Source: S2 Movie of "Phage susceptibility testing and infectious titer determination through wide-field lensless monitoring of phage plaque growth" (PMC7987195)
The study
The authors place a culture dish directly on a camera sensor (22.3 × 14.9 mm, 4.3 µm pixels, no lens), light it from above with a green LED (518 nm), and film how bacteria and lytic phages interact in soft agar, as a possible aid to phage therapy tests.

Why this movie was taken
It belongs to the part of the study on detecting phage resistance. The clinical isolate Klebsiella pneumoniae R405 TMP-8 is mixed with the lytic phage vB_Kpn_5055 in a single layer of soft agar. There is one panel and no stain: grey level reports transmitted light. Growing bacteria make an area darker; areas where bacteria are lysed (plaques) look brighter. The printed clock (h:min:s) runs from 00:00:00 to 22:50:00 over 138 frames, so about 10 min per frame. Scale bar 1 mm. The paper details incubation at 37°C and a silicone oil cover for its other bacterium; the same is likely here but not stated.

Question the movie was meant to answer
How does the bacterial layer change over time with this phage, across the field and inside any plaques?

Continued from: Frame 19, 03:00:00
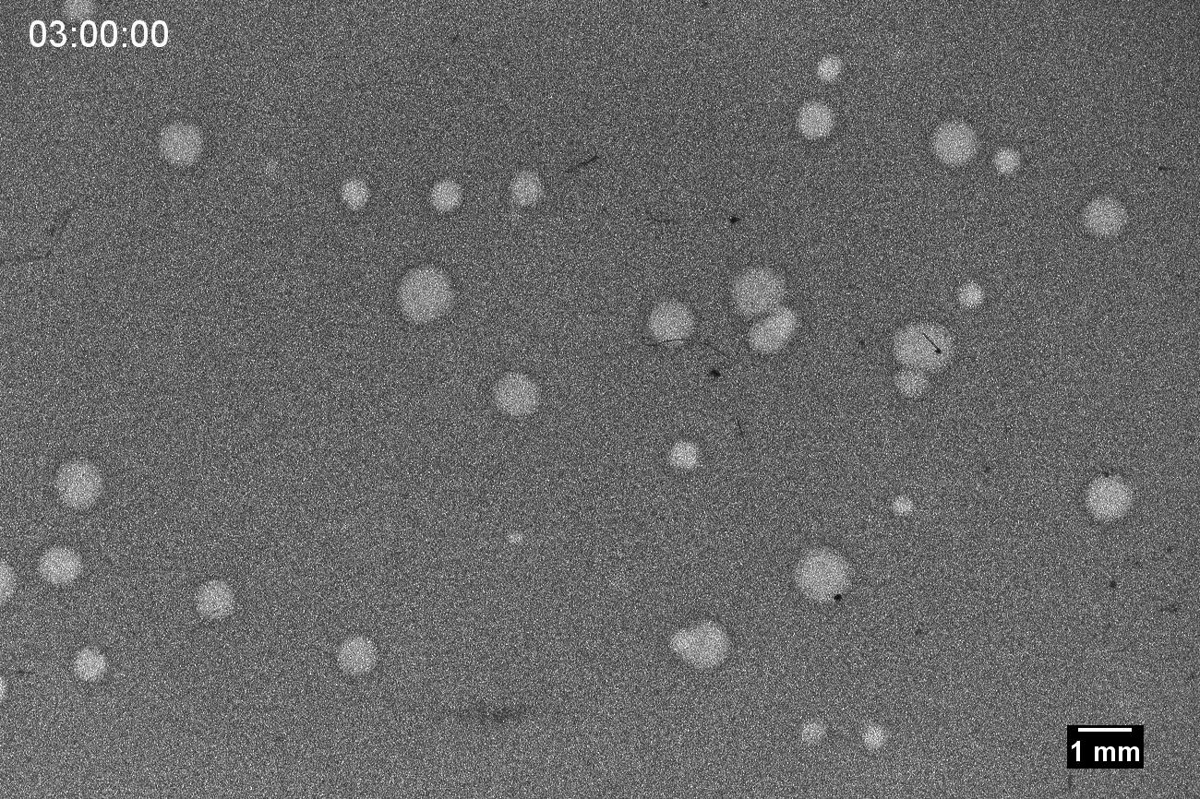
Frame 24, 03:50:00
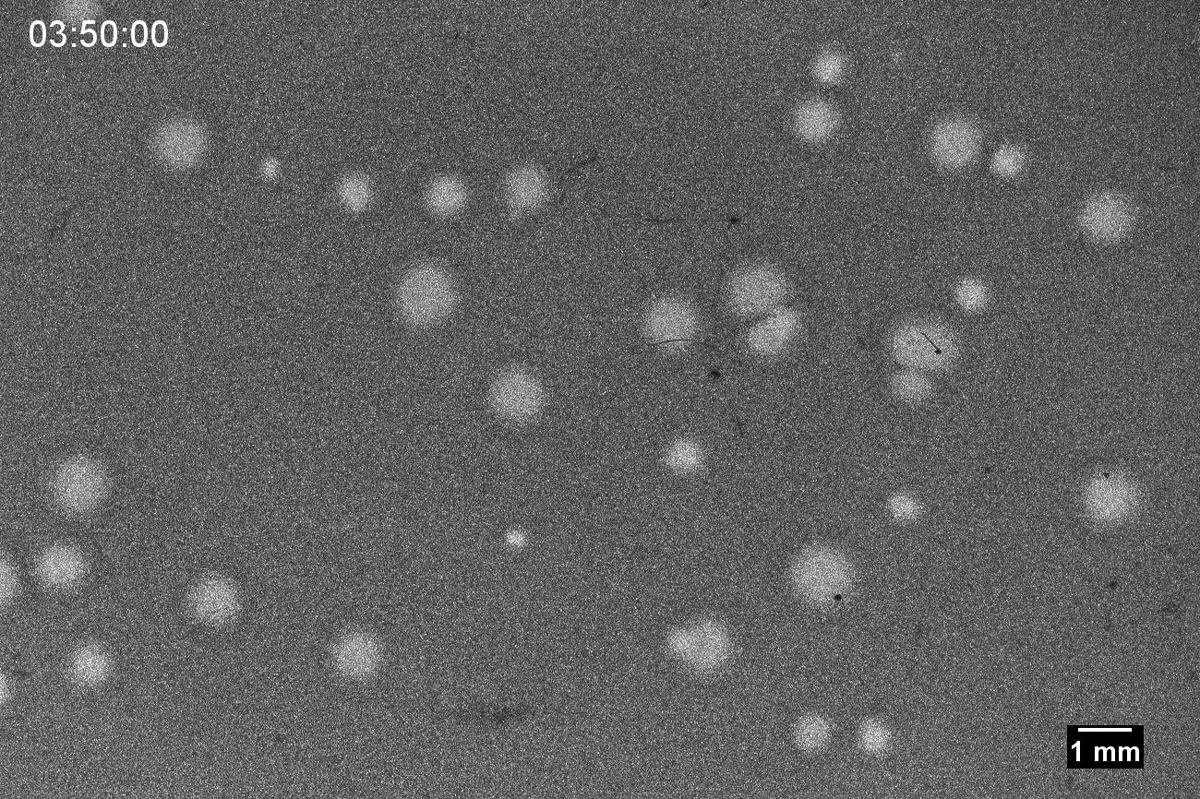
Phage vB_Kpn_5055 is running out of ground: its lysis fronts slow and then stall as the Klebsiella lawn thickens. Isolated plaques widen from about 0.8 mm to just over 0.9 mm by 03:30, roughly 2 µm per minute at each front and about half the earlier pace, then gain almost nothing in the last 20 minutes. A partly cleared skirt outside each plaque still spreads a little and softens the margin, suggesting a zone where lysed and surviving cells mix, though diffraction also blurs edges. Most lytic phages cannot sustain productive infection in stationary-phase hosts, which sets a final plaque size (PMC3176204). Denser, slower-growing bacteria here probably trap more virions and return fewer.

The lawn strip above the elongated plaque persists as a thin dark seam, correcting my view that it was nearly gone; another separates the oval plaque from its lower neighbour. Bacteria there may be lysing slowly, or the plaques may lie at different depths.

Two late foci, in the upper left and below mid-field, have become distinct plaques, so the phage can still multiply. Plaque interiors show no discrete regrowth, so resistance remains undetected.

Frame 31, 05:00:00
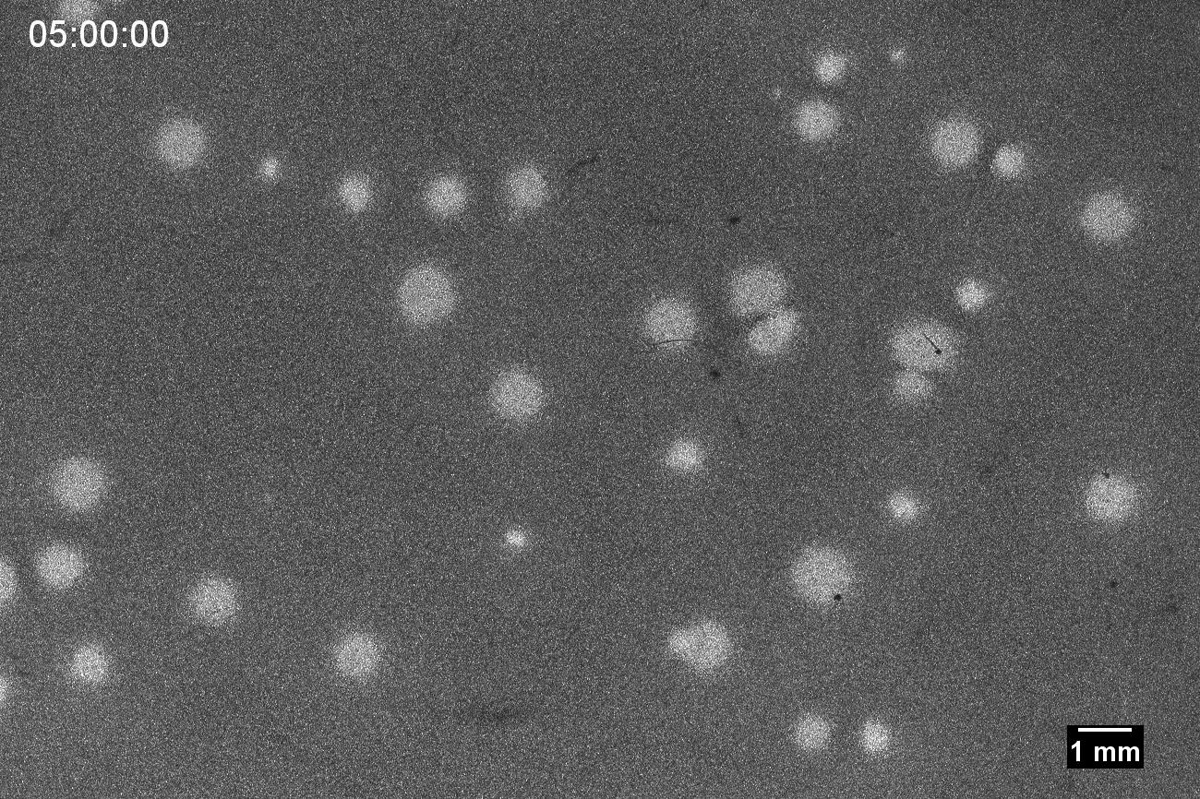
Phage vB_Kpn_5055 has stopped spreading, while the Klebsiella lawn still thickens a little. Well-isolated plaques hold about 0.95 mm for 70 minutes and their soft outer skirts draw in slightly, so the stall noted earlier has become an arrest. The lawn dims by about 6% while plaque centres barely change, which makes the plaques stand out more without widening. Bacteria at the margins are probably nearing stationary phase, perhaps short of nutrients or oxygen. Receptor changes across the lawn could also contribute.

The lawn's thickening is no longer even. A broad, faint paler ring has formed around isolated plaques, reaching roughly 2 mm from the plaque centre, because bacteria there darken less than those farther out. In Klebsiella, a phage capsule depolymerase often makes such a halo, but better-fed bacteria far from plaques or low-level lysis could also explain it.

The seams between touching plaques persist although phages probably reach them from both sides, which favours bacteria that no longer support productive infection over plaques about to merge. Small, late plaques stay small, so arrest depends more on the lawn's state than on plaque size.

Tiny foci sharpen near the upper-right pair, one already faint at 03:50 and one from about 04:10, and another appears left of centre. Limited lysis may continue there, or the denser lawn may be revealing earlier clearing. The plaques show no clear regrowth.

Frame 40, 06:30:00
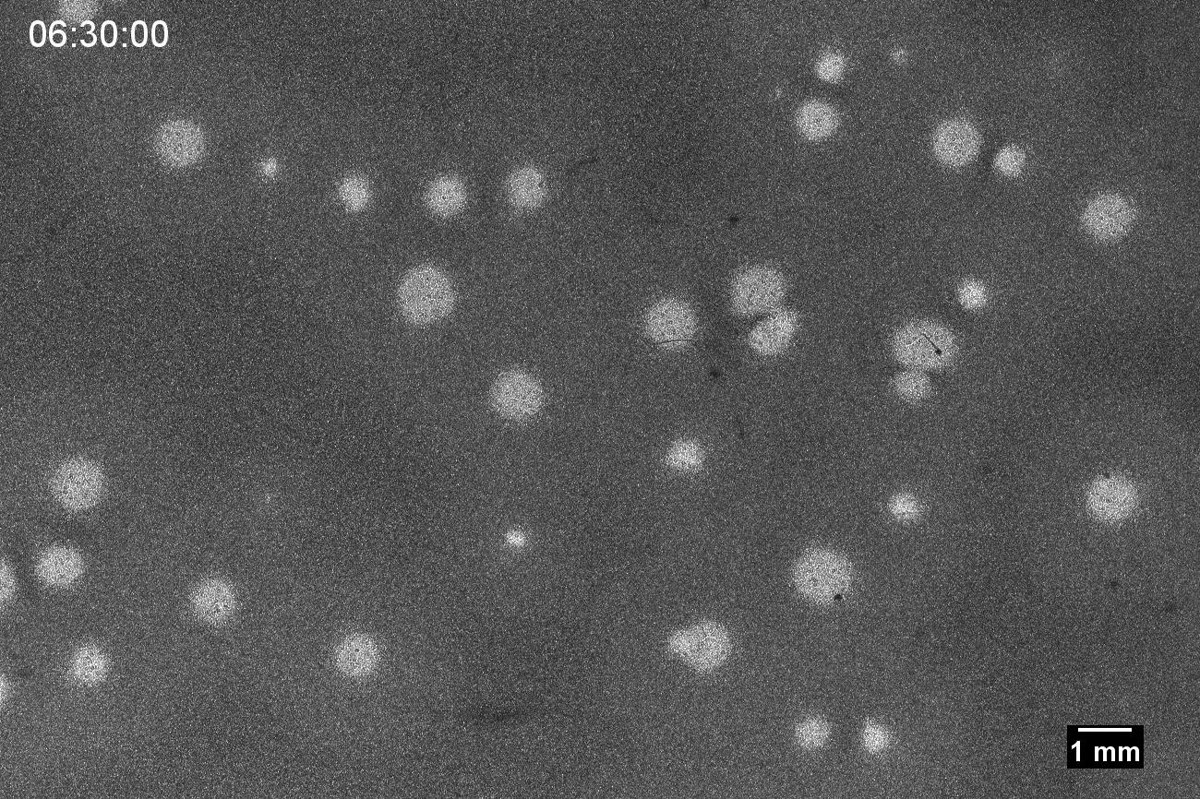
Phage vB_Kpn_5055 has stopped enlarging its plaques, but the surrounding Klebsiella lawn is still changing. Over 90 minutes the larger plaques hold at just under 1 mm while their margins sharpen and the seams between touching ones stand out more. Bacteria that phage no longer clears are probably thickening right up to each edge.

The paler rings around plaques become plain, clearest around the isolated one near the right edge, because the lawn near plaques darkens by only about 6% while lawn about 2.5 mm from a plaque centre darkens by about 10%. Many Klebsiella phages carry capsule-degrading depolymerases that diffuse beyond the lysis front, so stripped capsule could make these bacteria scatter less; low-level lysis is another possibility. Uneven nutrients or oxygen could also contribute, and only continued outward spread would favour a plaque-derived agent.

A few fine dark points can now be made out inside some plaques, where the cleared gel had been plain. These could be the first resistant microcolonies, but they barely exceed the grain.

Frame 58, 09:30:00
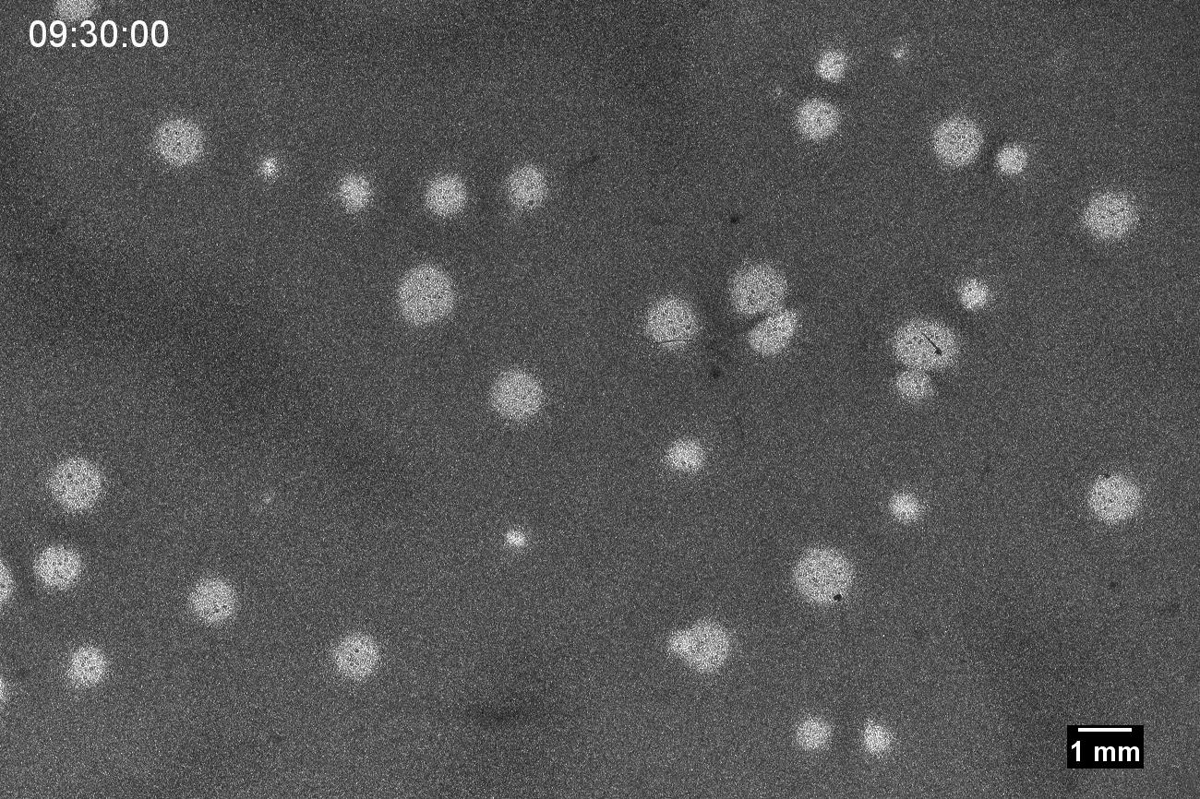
The pale zones around the plaques are spreading through the Klebsiella lawn, although phage vB_Kpn_5055 clears no new ground. Over three hours, plaque diameters stay fixed while these zones widen slowly and blend together. The darker lawn shrinks to bands far from plaques, clearest as a diagonal strip between the upper-left and lower-left groups, and the halo around the isolated right-hand plaque no longer has a distinct outer limit. This outward spread strengthens the case for a plaque-derived agent. A free depolymerase is a good candidate: as a protein it should diffuse faster than whole virions and could strip capsule without killing cells. Slow lysis or nutrient and oxygen gradients remain possible.

Seams between touching plaques persist, so the bacteria there still resist clearing. Inside several plaques, fine dark points have become more distinct and recur at similar places, notably in the oval plaque and the one near the left edge. These are probably surviving bacteria growing into microcolonies, but growth alone cannot separate heritable resistance from temporary tolerance, and grain still limits the count.

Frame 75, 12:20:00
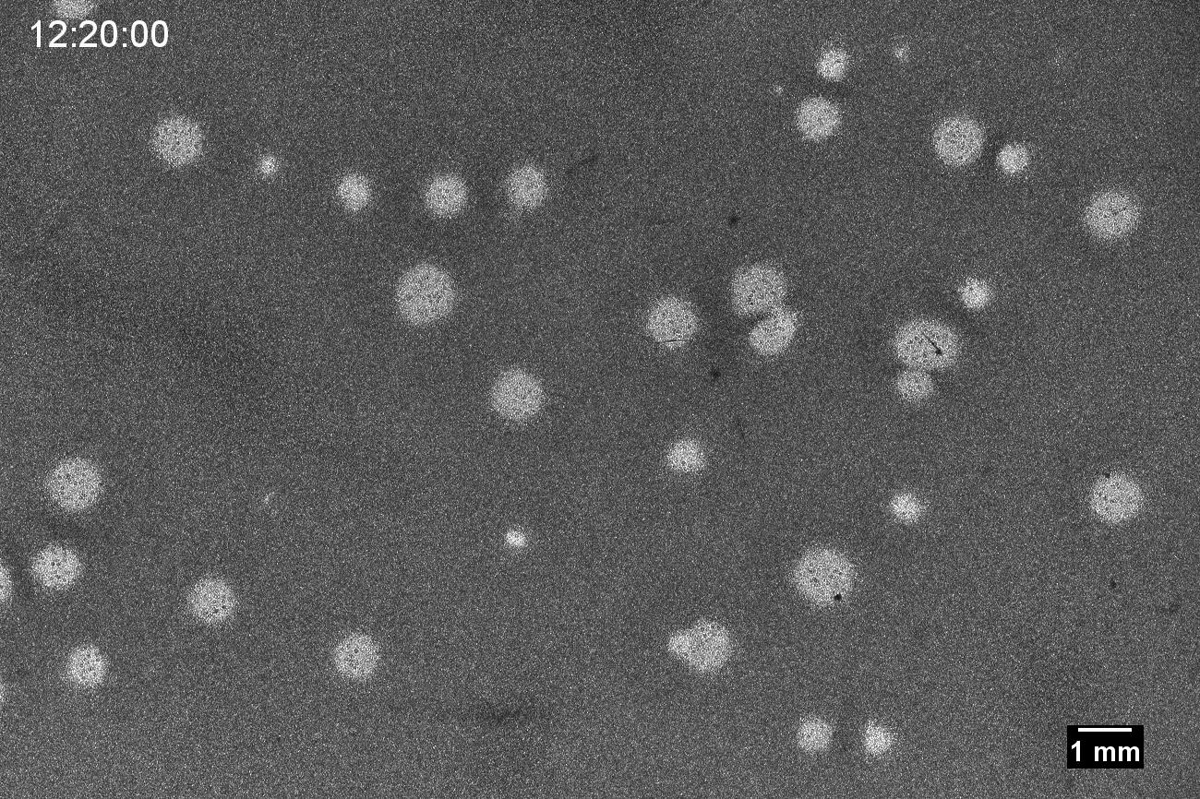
The Klebsiella lawn is converging on one paler, nearly uniform state, while phage vB_Kpn_5055 clears almost no new ground. Over almost three hours, the darker diagonal band between the upper-left and lower-left plaque groups fades gradually and retracts from its lower end, leaving a short, weak remnant, and the dark area in the lower right nearly disappears. The older pale zones brighten too, by about 5-9% against 12-18% in the darkest areas, while plaque interiors stay level, so the bacteria and not the lamp are changing. A diffusing depolymerase trimming capsule would explain why the dark areas catch up, but lawn-wide paling points to a second, general process, probably ageing of stationary cells or slow autolysis.

Plaque diameters change by only about 0.04 mm, and the seams between touching plaques hold. Dark points inside plaques become darker and more numerous, with a combined shadow about half as large again as at 09:30. They shift with the plaques rather than with the fixed specks, so they lie in the gel. This fits surviving bacteria growing slowly into microcolonies where phage has killed their neighbours. Such growth beside abundant phage favours resistance, but does not show that it is heritable.

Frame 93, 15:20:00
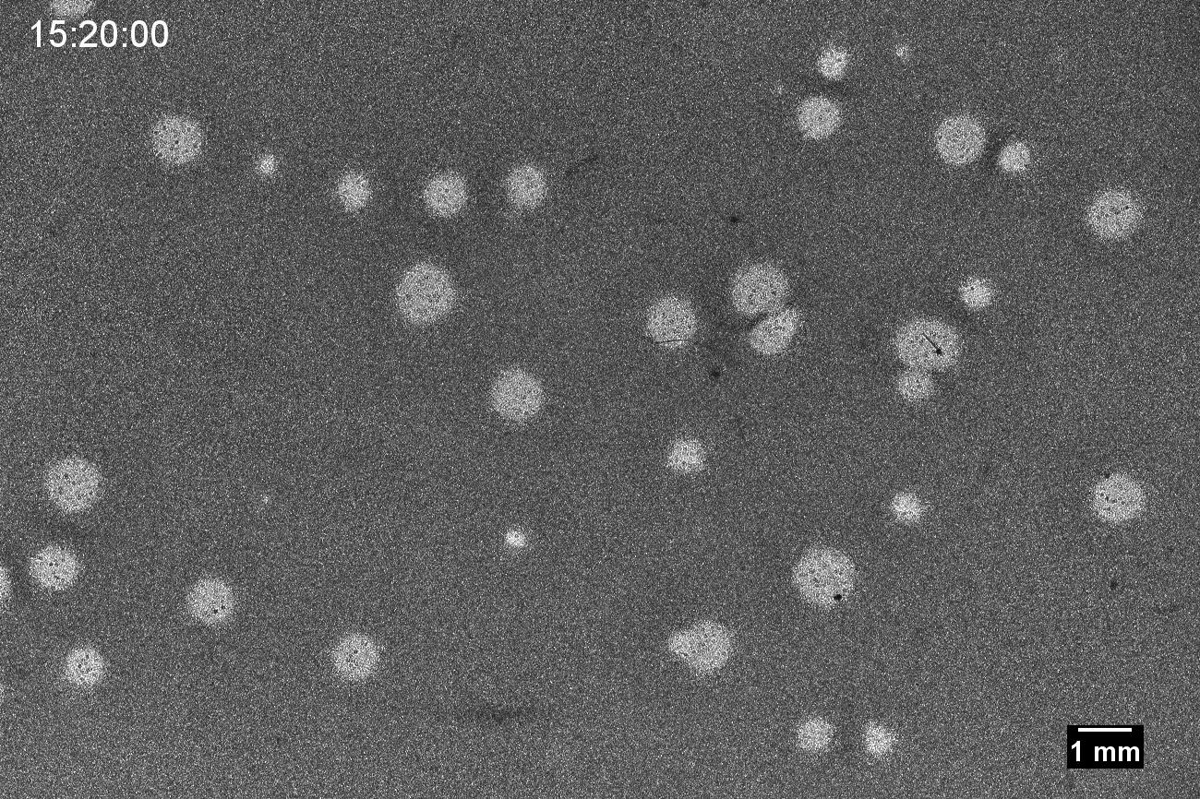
The Klebsiella lawn has finished converging on one paler state, while phage vB_Kpn_5055 still opens no new ground. The last dark remnant between the upper-left and lower-left plaque groups fades gradually until about 14:00-14:20, then the area stays even. The lawn as a whole still brightens by about 5% while plaque interiors do not, so a general ageing of the bacteria continues on top of any capsule loss.

One feature fits a plaque-derived enzyme less well: narrow seams between close plaques become darker relative to the paling lawn, although they lie nearest its likely source. Bacteria there may be denser because they draw spare nutrients from cleared plaques on both sides, so capsule loss alone probably does not set lawn turbidity.

Larger plaques hold their diameters almost exactly, and the tiniest late foci keep their contrast. Inside the plaques the dark points keep growing: their combined shadow roughly doubles in three hours, and several plaques, notably near the left and right edges, now hold clear, separate points. Nothing was there before the lawn grew, so debris is an unlikely source. Surviving bacteria are probably building microcolonies in cleared gel, perhaps on nutrients their lysed neighbours left, and this is the strongest sign of phage resistance so far.

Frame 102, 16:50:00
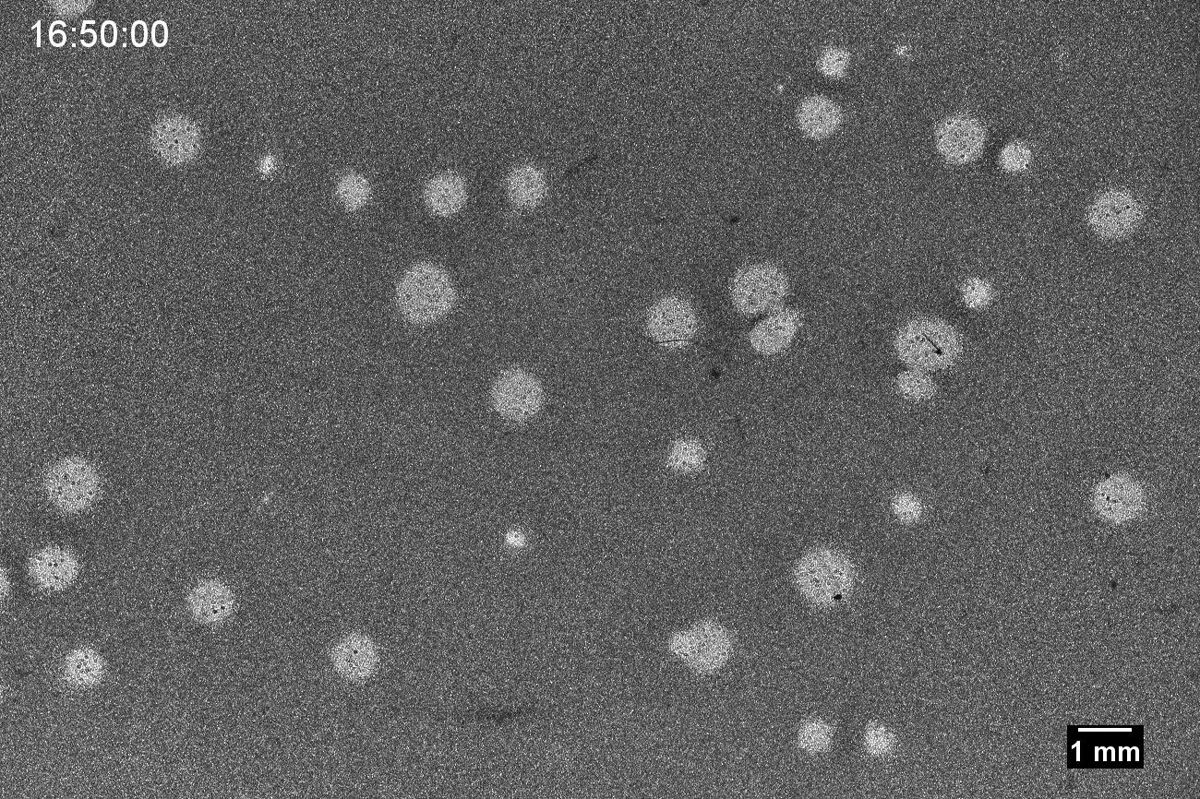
The Klebsiella lawn and phage vB_Kpn_5055 are close to a standstill, but the survivors inside the plaques are not. Over these 90 minutes no new plaque opens, and the larger ones keep nearly the same diameters and outlines. The lawn is probably in stationary phase. Virions and any free depolymerase may well persist in the gel, but bacteria at the margins no longer seem to support clearing.

The seams hold as well: the dark strip between the close pair right of centre and the shading between the two plaques near the left edge stay about 15% darker than the general lawn. Bacteria there remain dense and unlysed between two phage-filled plaques.

The tiniest late foci stay near the limit of visibility. Dark points inside several plaques hold their places and continue to darken, most clearly the strongest one in the isolated plaque near the right edge, and their combined shadow grows by about a fifth. Slow growth of microcolonies fits best. They are far from overgrowing the plaques, perhaps because most nutrients are spent, and heritable resistance remains untested.

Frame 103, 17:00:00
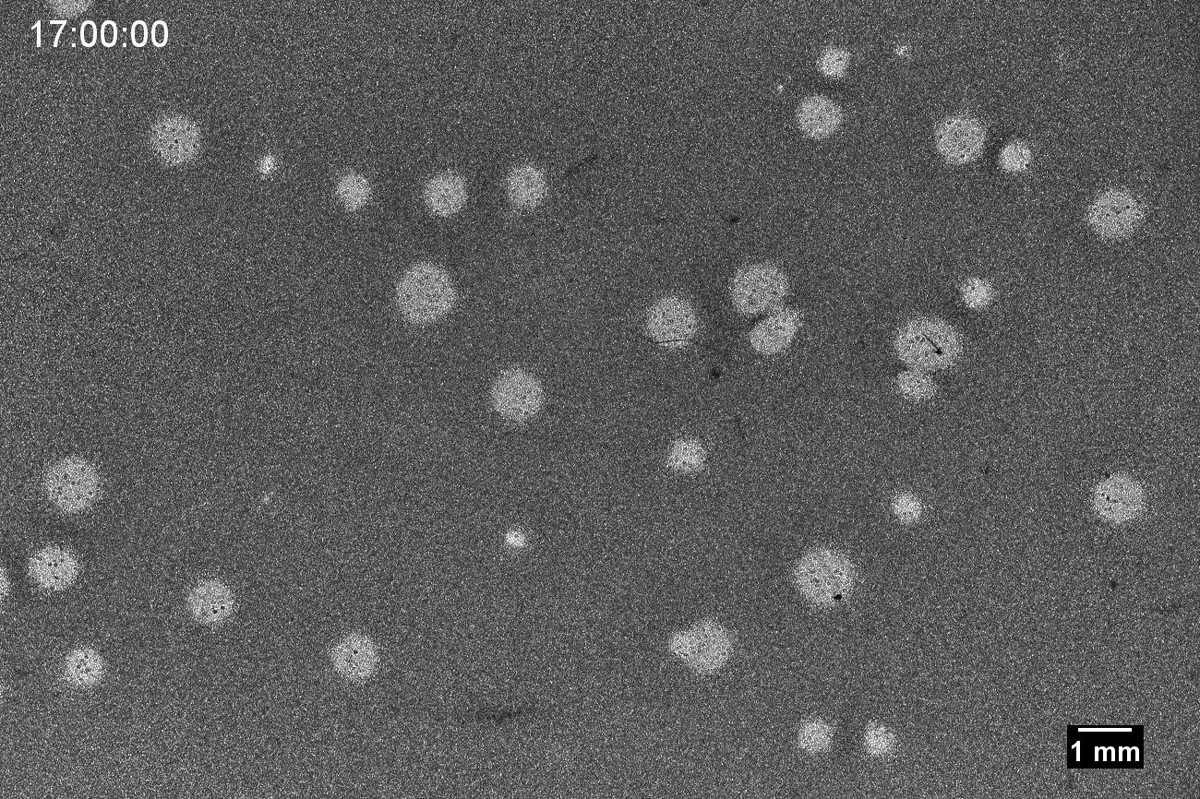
The Klebsiella layer shows no biological change over these ten minutes, and phage vB_Kpn_5055 neither widens a plaque nor opens a new one. At about 02:30, lysis fronts moved roughly 0.05 mm in the same time, so the stillness now fits bacteria at the margins that no longer support productive infection, probably because they are in stationary phase. The whole field, lawn and cleared plaques alike, dims by about 4% in one step, which is lighting or exposure rather than new growth.

The dark points inside the isolated plaque near the right edge recur in the same places, so they are real structures rather than random grain. Ten minutes is too short to show their slow darkening. The seams between close plaques also look the same.

